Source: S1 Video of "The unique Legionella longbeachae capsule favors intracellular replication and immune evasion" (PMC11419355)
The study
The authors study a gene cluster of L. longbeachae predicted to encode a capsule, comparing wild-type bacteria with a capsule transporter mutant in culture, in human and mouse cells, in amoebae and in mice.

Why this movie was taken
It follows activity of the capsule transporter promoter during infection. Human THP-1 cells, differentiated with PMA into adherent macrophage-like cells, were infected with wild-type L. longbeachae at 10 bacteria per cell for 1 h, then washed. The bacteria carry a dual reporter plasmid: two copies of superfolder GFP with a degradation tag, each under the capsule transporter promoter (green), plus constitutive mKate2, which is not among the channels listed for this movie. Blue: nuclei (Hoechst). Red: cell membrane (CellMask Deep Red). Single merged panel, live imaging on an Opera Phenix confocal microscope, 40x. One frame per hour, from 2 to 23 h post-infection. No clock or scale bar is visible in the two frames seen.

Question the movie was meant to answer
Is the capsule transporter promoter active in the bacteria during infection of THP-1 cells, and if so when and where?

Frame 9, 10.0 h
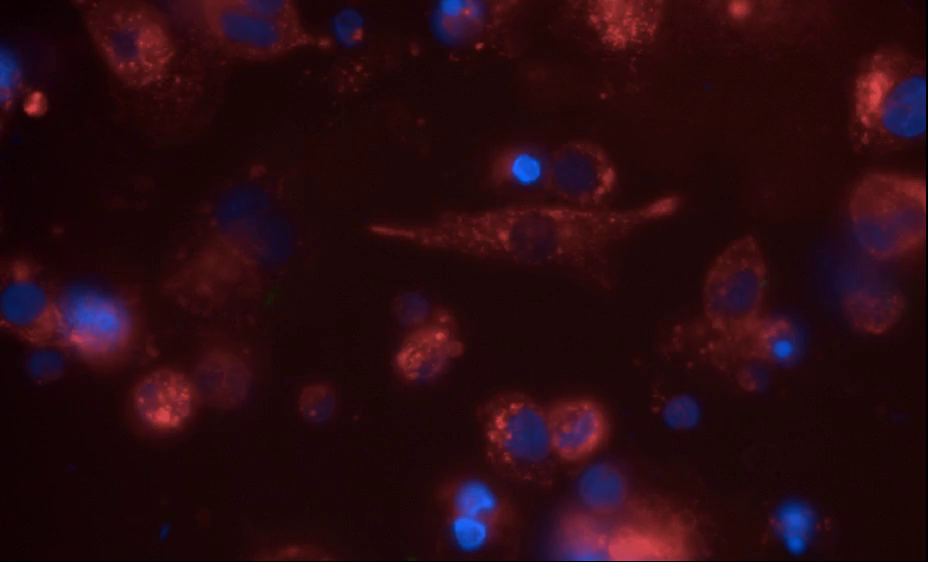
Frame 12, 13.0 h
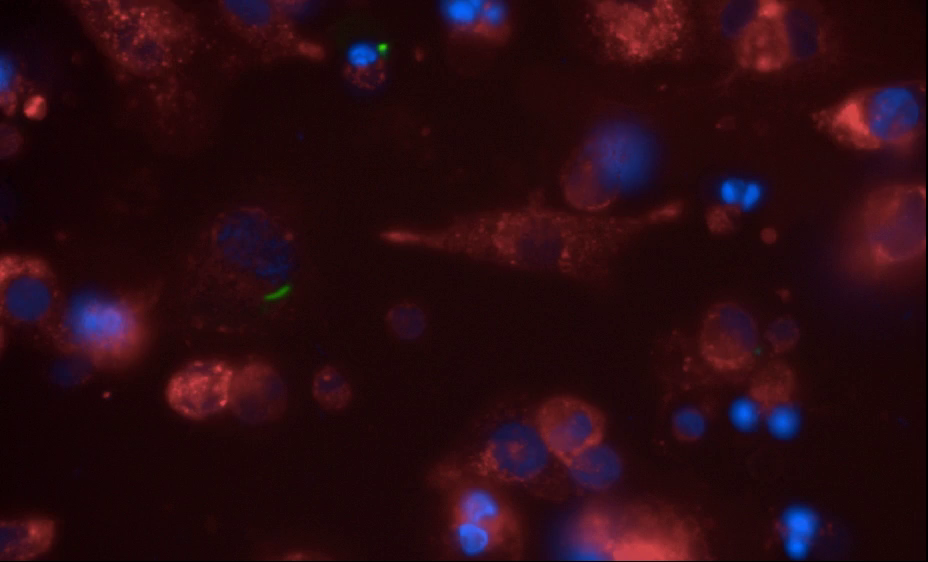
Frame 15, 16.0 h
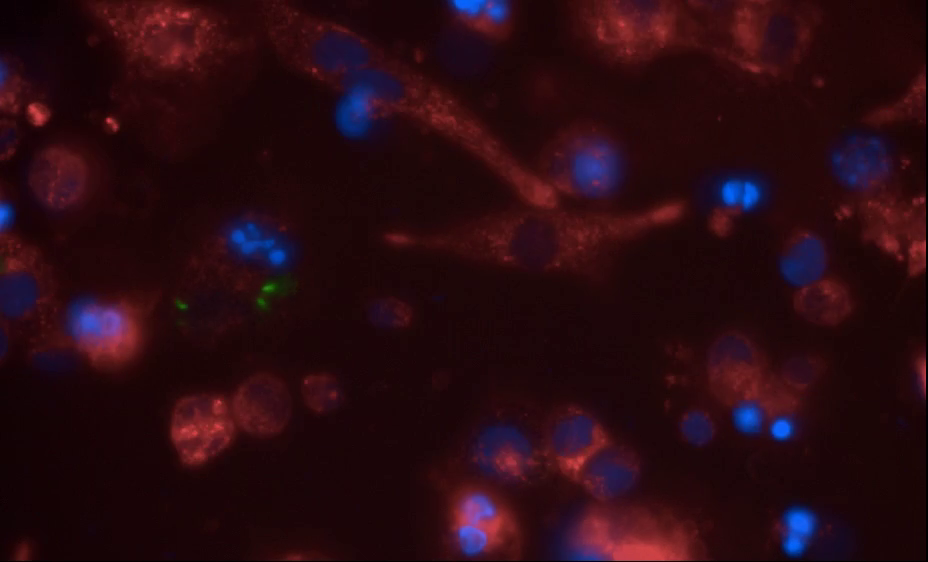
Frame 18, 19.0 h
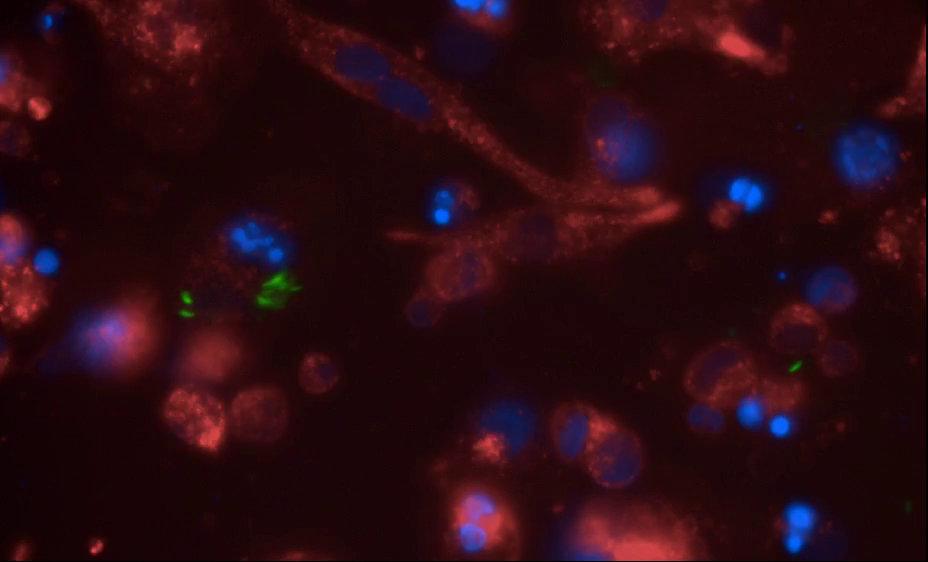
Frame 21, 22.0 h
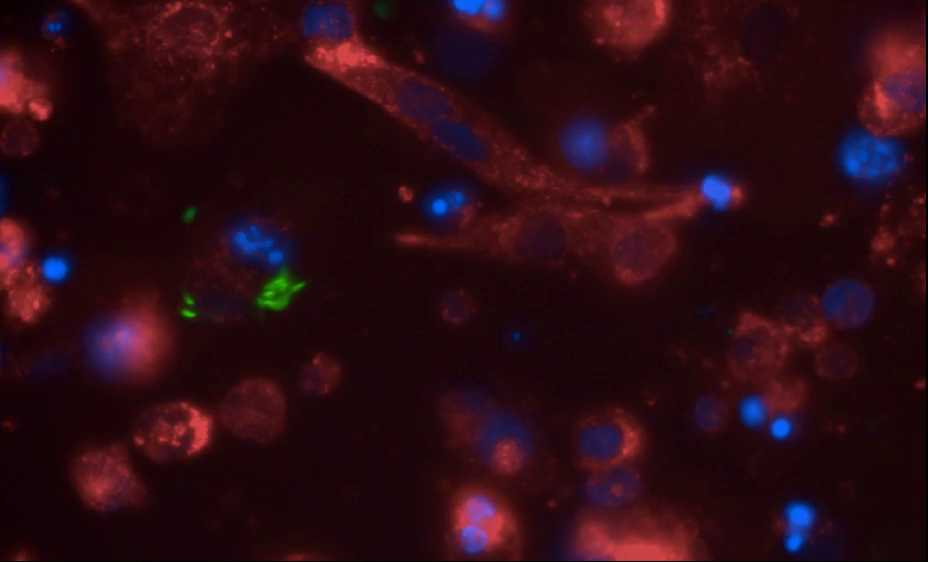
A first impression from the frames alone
Capsule transporter promoter comes on late, before the host nucleus collapses, and stays on after the host is dead. Seen: no GFP at this site until a trace at 10 h; bright by 13 h; chromatin clumps between 13 and 14 h; GFP is still rising at 23 h. From the earlier notes, the companion mKate2 shows a GFP-silent bacterium with this cell from 2 h and spreading by 8-10 h. Known: a degradation-tagged GFP should fade when transcription stops. Inference: the trigger is tied to a late replication or vacuole stage and does not need host death, and output outlasts both the host and rapid growth. Only one host shows this.

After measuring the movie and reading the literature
Capsule reporter brightens with a growing bacterial colony
In the one infected macrophage that shows it, a green reporter for the bacterial capsule transporter becomes visible at 10 h, before the cell's nucleus collapses, and brightens as the bacteria multiply, but the authors state that this GFP is not degraded as designed, so the movie cannot time when the promoter turns on or off.

Two tests the claim needs cannot be made. Host death is not measured, because there is no viability dye. Promoter shut-off cannot be read, because the authors report that the GFP degradation tag, which works in L. pneumophila, did not work in L. longbeachae, and that they cannot resolve the timing of expression during infection. Everything below rests on one host cell and one colony.

The first reader's sequence is correct. A faint mKate2-labelled bacterium is with this cell from 2 h. GFP is unmeasurable through 8 h, a trace appears by 10 h, and it rises to the end. Chromatin is mottled at 13 h and collapsed at 14 h. Visible GFP therefore precedes overt nuclear collapse by 3-4 h, in 1 of 1 host, though the nucleus is already dim and blurred from 8 h.

The meaning is weaker. The companion mKate2 movie shows the colony expanding in these same hours, from 4.9k at 10 h to 53k at 14 h and 313k at 23 h. GFP/mKate2 is already 0.35 at 10 h and lies between 0.40 and 0.63 afterwards. Part of the late rise is display compression of mKate2. The control colony brightens similarly in mKate2 with a ratio of at most 0.04, so GFP depends on the promoter.

Was the founder truly off earlier? Its ratio is -0.04 to 0.14 at 2, 3, 4, 8 and 9 h, against 0.32 at 10 h. Similarly dim isolated bacteria elsewhere in the same host mostly read 0.34-0.73, which favours a real increase; two others read 0.12 and 0.16, and dim pixels by the colony read as low as 0.04. I leave this open, at about 45%. It is not a general infection clock: 15 of 39 bright bacterial sightings elsewhere are already green at 2-9 h, which the authors ascribe to slow GFP degradation.

'Stays on after collapse' survives in a narrow form. With nuclear sharpness steady, GFP rises 5.9-fold between 16 and 23 h, which needs net synthesis even of stable GFP. 'Outlasts rapid growth' does not survive: mKate2 rises at least 3.2-fold over those hours.

The paper reports onset at about 12 h with continuous increase and prints this cell. Only the order against chromatin collapse is additional. Bright mKate2 objects without GFP were raised by a reviewer and attributed to defocus. The observation is real and largely in the source; its key inference is undercut by the authors' own control.

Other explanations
Not mutually exclusive with the best explanation.
1. Real increase in promoter output per bacterium near 9-10 h: about 45%. For: founder 0.02 to 0.14 before, 0.32 at 10 h; matched controls 0.34-0.73. Against: two dim spots read 0.12-0.16, dim-pixel control unstable, focus changes at 8-12 h, one founder.
2. A general stage trigger of infection: about 15%. Against: 15 of 39 bright bacterial object-frames outside the colony are already green (ratio >0.3) at 2-9 h; later 39 of 61 are GFP-low (<0.1) (repeated sightings, not independent bacteria).
3. Output outlasting growth: about 5%. Against: mKate2 keeps rising; tag failure.
4. Host nuclear collapse as trigger: about 5%. Against: GFP comes 3-4 h earlier (1 of 1).
5. Bleed-through or autofluorescence: <3%. Against: control.
6. Focus alone making the onset: about 10%. The nucleus and the group blur at 8-12 h.

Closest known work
Nearest: PMC11419355 (source, opened): same cell, late onset, continuous rise, promoter-free control; left over is only GFP order against chromatin collapse and the hourly GFP/mKate2 ratio, in one host. PMC2824747 (opened, passages): L. longbeachae genome/transcriptome, predicted capsule, capsule seen by electron microscopy in post-exponential broth, less pronounced biphasic cycle; no in-cell reporter. PMC5311068 (opened, passages): live imaging of L. pneumophila and macrophage death; no capsule reporter. PMC5955191 (opened, passages): L. pneumophila virulence-gene RT-PCR over time in THP-1; different species and genes. PMC7047822 (seen in search, not opened): Burkholderia promoter trap in macrophages.

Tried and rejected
A check returned no output and was replaced; a check crashed after printing the matched control and was completed in a check. An 8 h spot at (290,300), mKate2 about 20 without GFP, was rejected as the founder: a check shows it is a separate bright spot. Early silence was first downgraded by a dim-pixel control, then partly restored by isolated dim bacteria, which also gave two low readings. The late ratio rise was downgraded because mKate2 display plateaus. Bleed-through rejected with S3/S4. All values come from compressed, display-scaled 8-bit merges, so ratios are relative.

